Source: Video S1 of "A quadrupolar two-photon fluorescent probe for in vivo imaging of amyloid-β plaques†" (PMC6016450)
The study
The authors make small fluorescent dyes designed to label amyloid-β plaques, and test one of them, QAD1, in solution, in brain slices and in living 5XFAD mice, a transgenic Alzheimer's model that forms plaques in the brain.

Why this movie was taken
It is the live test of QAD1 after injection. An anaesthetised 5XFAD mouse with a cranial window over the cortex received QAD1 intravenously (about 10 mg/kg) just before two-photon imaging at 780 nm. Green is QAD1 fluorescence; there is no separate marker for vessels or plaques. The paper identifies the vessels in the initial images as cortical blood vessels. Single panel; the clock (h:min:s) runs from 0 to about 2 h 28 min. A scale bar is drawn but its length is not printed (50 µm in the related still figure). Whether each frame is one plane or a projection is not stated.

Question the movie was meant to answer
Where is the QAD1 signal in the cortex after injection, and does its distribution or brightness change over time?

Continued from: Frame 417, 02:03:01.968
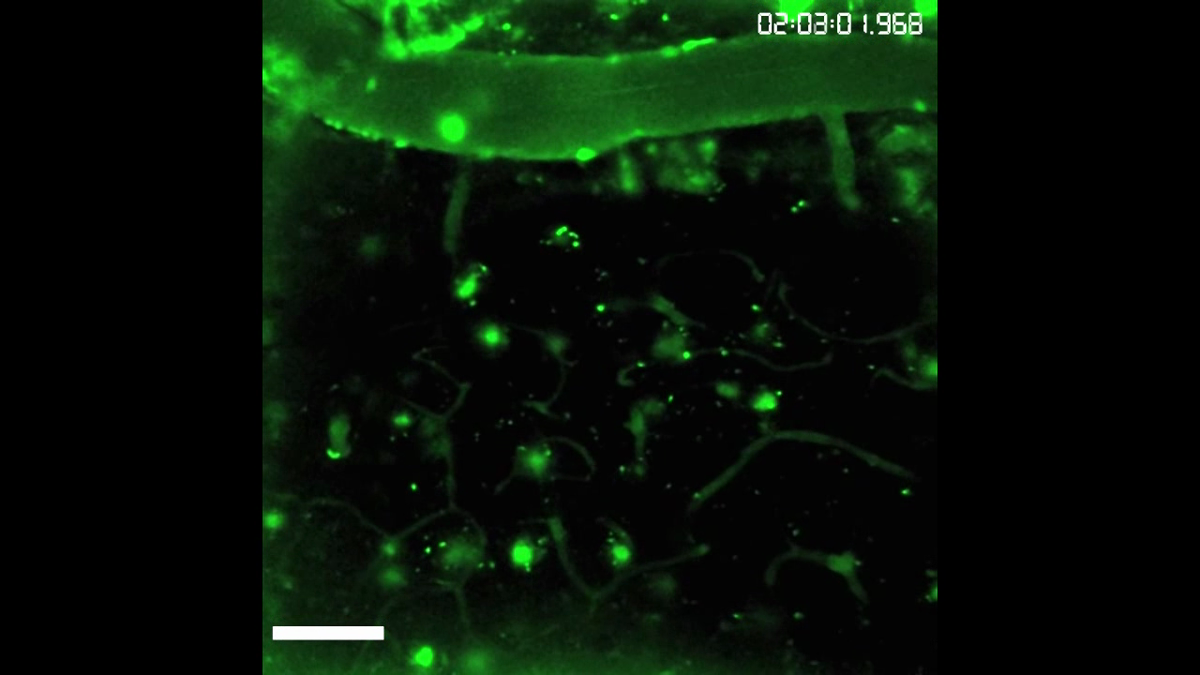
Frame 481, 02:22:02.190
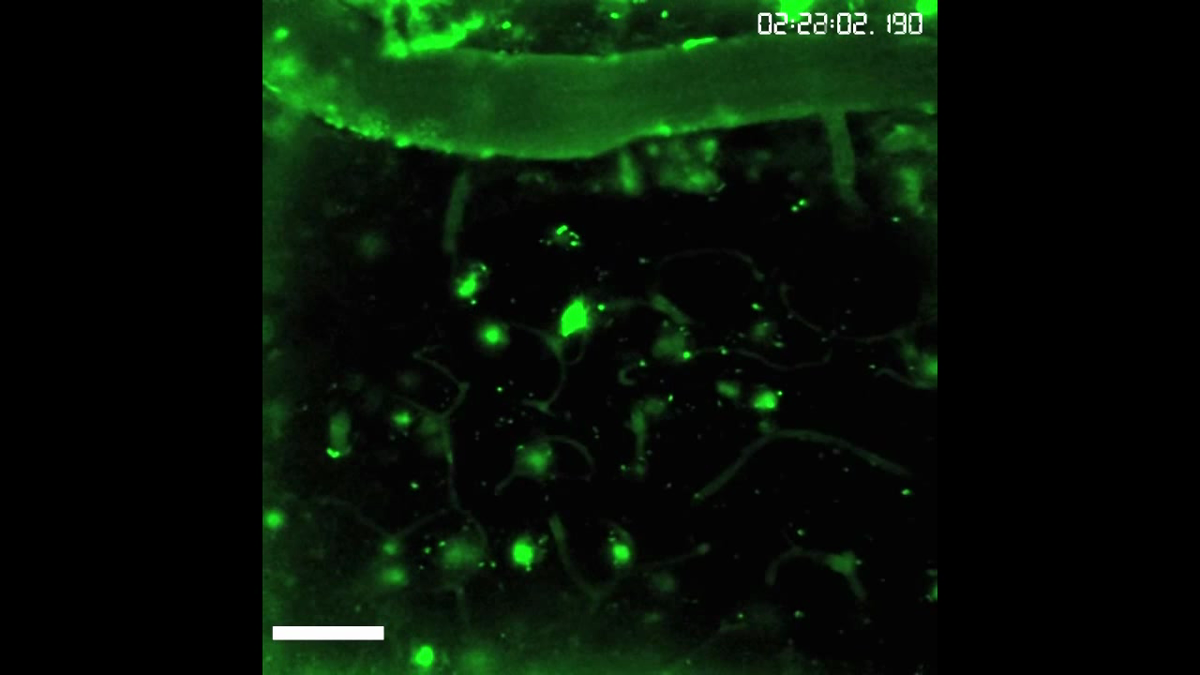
QAD1-loaded cells are still circulating and lodging in the cortex, and one of them, or a dye-rich clump, now appears stuck in a capillary. At 2 h 05 a streaked haze spreads across and below the site, probably dye-laden material moving while it was scanned, and by 2 h 06 a saturated body about 20 µm long fills a place beside a thin vessel, with a bright curved tail outlining the adjoining capillary loop. The tail fades by 2 h 08, returns on one side at 2 h 18, outlines the loop strongly again at 2 h 20 and fades by 2 h 22. This repeated filling and emptying beside a fixed body suggests trapped plasma or a mobile cell extension. The body stays until 2 h 22, longer than earlier compact occupants. In other Alzheimer's mouse models, adherent neutrophils stall capillary flow (PMC7303150), but flow is not resolved here. Its abrupt arrival argues against plaque binding.

On the venule's lower wall, an adherent body creeps about 16 µm by 2 h 12, pauses, stretches along the wall and is gone by 2 h 22. Some capillaries also fade then, so a slight focus shift may contribute.

Most fixed tissue bodies change little and one keeps brightening, while plasma dims slightly. QAD1 is near plateau in tissue, with no gross leak; the compact bodies may be small plaques, but nothing here confirms it.

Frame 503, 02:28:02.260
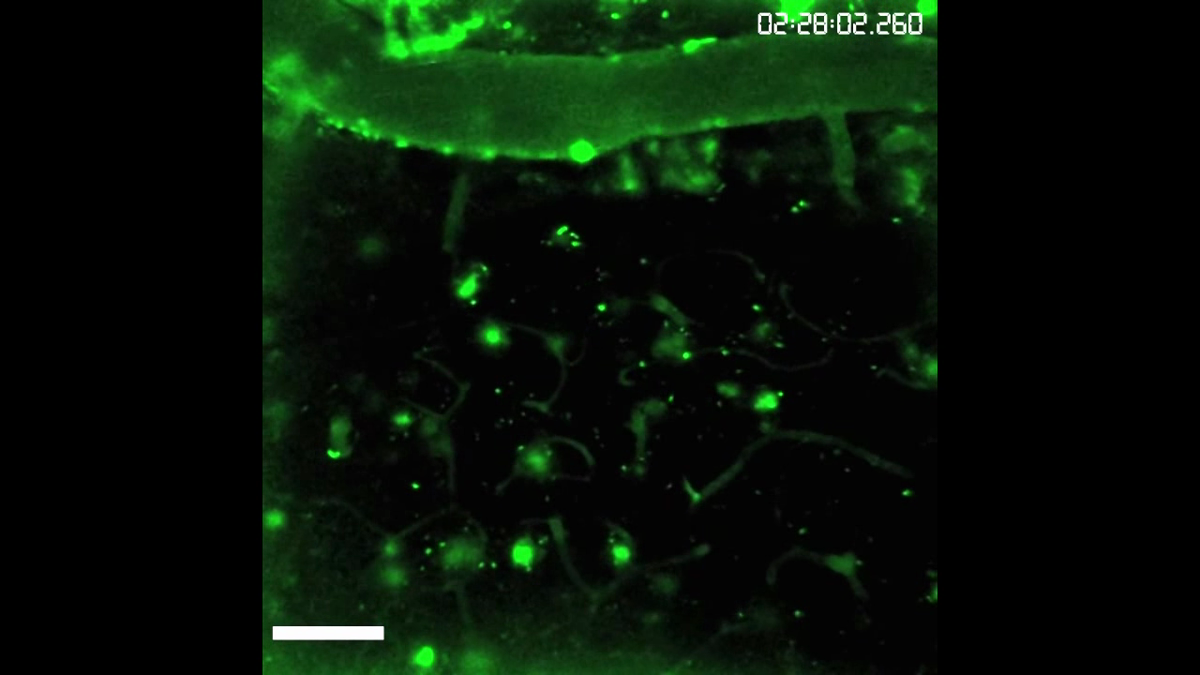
The body lodged in the capillary lets go, ending a stay of roughly 20 minutes. It holds its place until 2 h 24, then at 2 h 25 is smaller and tapered, with a tail pointing down the adjoining capillary, and by 2 h 27 it is gone. The neighbouring capillary stays thinly filled and no leak appears. Retracting to a tail suits a squeezing leukocyte better than an inert dye clump, and excludes a plaque there.

On the venule's lower wall, a saturated body about 14 µm long arrives between 2 h 25 and 2 h 27, then rounds up and shifts about 5 µm. A smaller one creeps perhaps 7 µm the same way before disappearing; both fit adherent leukocytes. A bright tip at 2 h 28 marks the end of a broader curved capillary deeper in the bed, where a similar flash appeared near 1 h 01, so a passing cell at that bend is likely, or a slight depth shift.

Plasma and the fixed bodies with puncta hold steady. By the end, QAD1 is in plasma, mobile cells and stable tissue bodies. The brightest fixed bodies are compact, about 8–10 µm across, and sparsely scattered, which fits small plaques better than general labelling of neurons, but without a second marker none can be confirmed as amyloid.

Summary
QAD1 starts in the plasma, and the brain tissue then takes it up while blood levels fall. At 0 min the cortical vessels are filled with dye, the large surface vessel (probably a venule) is saturated, and the tissue is dark except for small puncta. Rounded, roughly cell-sized bodies emerge between capillaries from about 5 min, and the venule is losing saturation by 9 min. Capillary signal halves by 29 min and ends near a fifth of its start, though depth drift may add to this. Over the same time the fixed bodies brighten: about half of their average gain comes by 20–30 min and about four fifths by 1 h 06. Later change is a slow tail, with a few bodies still brightening and plasma still falling about a tenth every 20 min. The barrier shows no gross leak, so passage across endothelium is the likely route. From the first minutes, dye-rich bodies, most likely leukocytes, pass through side branches and capillaries, and later they crawl over the venule's inner surface.

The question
Largely answered for distribution, not for identity. QAD1 is mainly in vessels at 0 min, in vessels, tissue bodies and mobile cells by 29 min, and by 2 h 28 the tissue bodies stand out while plasma is dim. Opposite trends in vessels and fixed bodies support dye reaching brain tissue and staying there. The venule's earliest fall is hidden by saturation, but the unsaturated capillaries show it. By the end the brightest bodies are compact, about 8–10 µm across, fixed and sparsely scattered. Small amyloid plaques are therefore the leading reading, but cells with lipofuscin that retain dye are not excluded. In 5XFAD mice another amyloid dye peaked in plaques within about 5 min (PMC7426431), so the rise here is slow. A second amyloid marker, a pre-injection frame and a wild-type mouse are missing.

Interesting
Cells crawl inside the main venule, and two of them turn. One crosses from the lower wall to the upper and back between 1 h 07 and 1 h 24, about 120 µm, then joins a cluster that moves about 95 µm along the wall by 1 h 44. Another zigzags between the walls from 1 h 28 to 1 h 53. Reversals across the stream mean active migration. Patrolling monocytes meander like this (PMC5742122) and are drawn to amyloid-bearing vessel walls in Alzheimer's mice (PMC10341981), but neutrophils, window surgery or laser exposure remain possible. I am confident of adhesion and crawling, much less so of cell type. CX3CR1 reporters, Ly6G antibody, integrin blockade and wild-type controls would test it.

Capillaries hold bright bodies temporarily, for about seven minutes from 21 min, two or three at 47 min and about 20 from 2 h 06. These may be leukocytes blocking flow, as neutrophils do in APP/PS1 mice (PMC7303150). Lodging is likely; blockage is unproven. Line scans of red-cell flow with a dextran plasma marker would show it.

Fixed beads line the venule's lower wall, visible as a scalloped edge from about 5 min to the end. They could be perivascular macrophages, endothelial dye deposits or vascular amyloid; I cannot choose. Methoxy-X04, a CD206 label and post-mortem amyloid antibody staining would separate them.

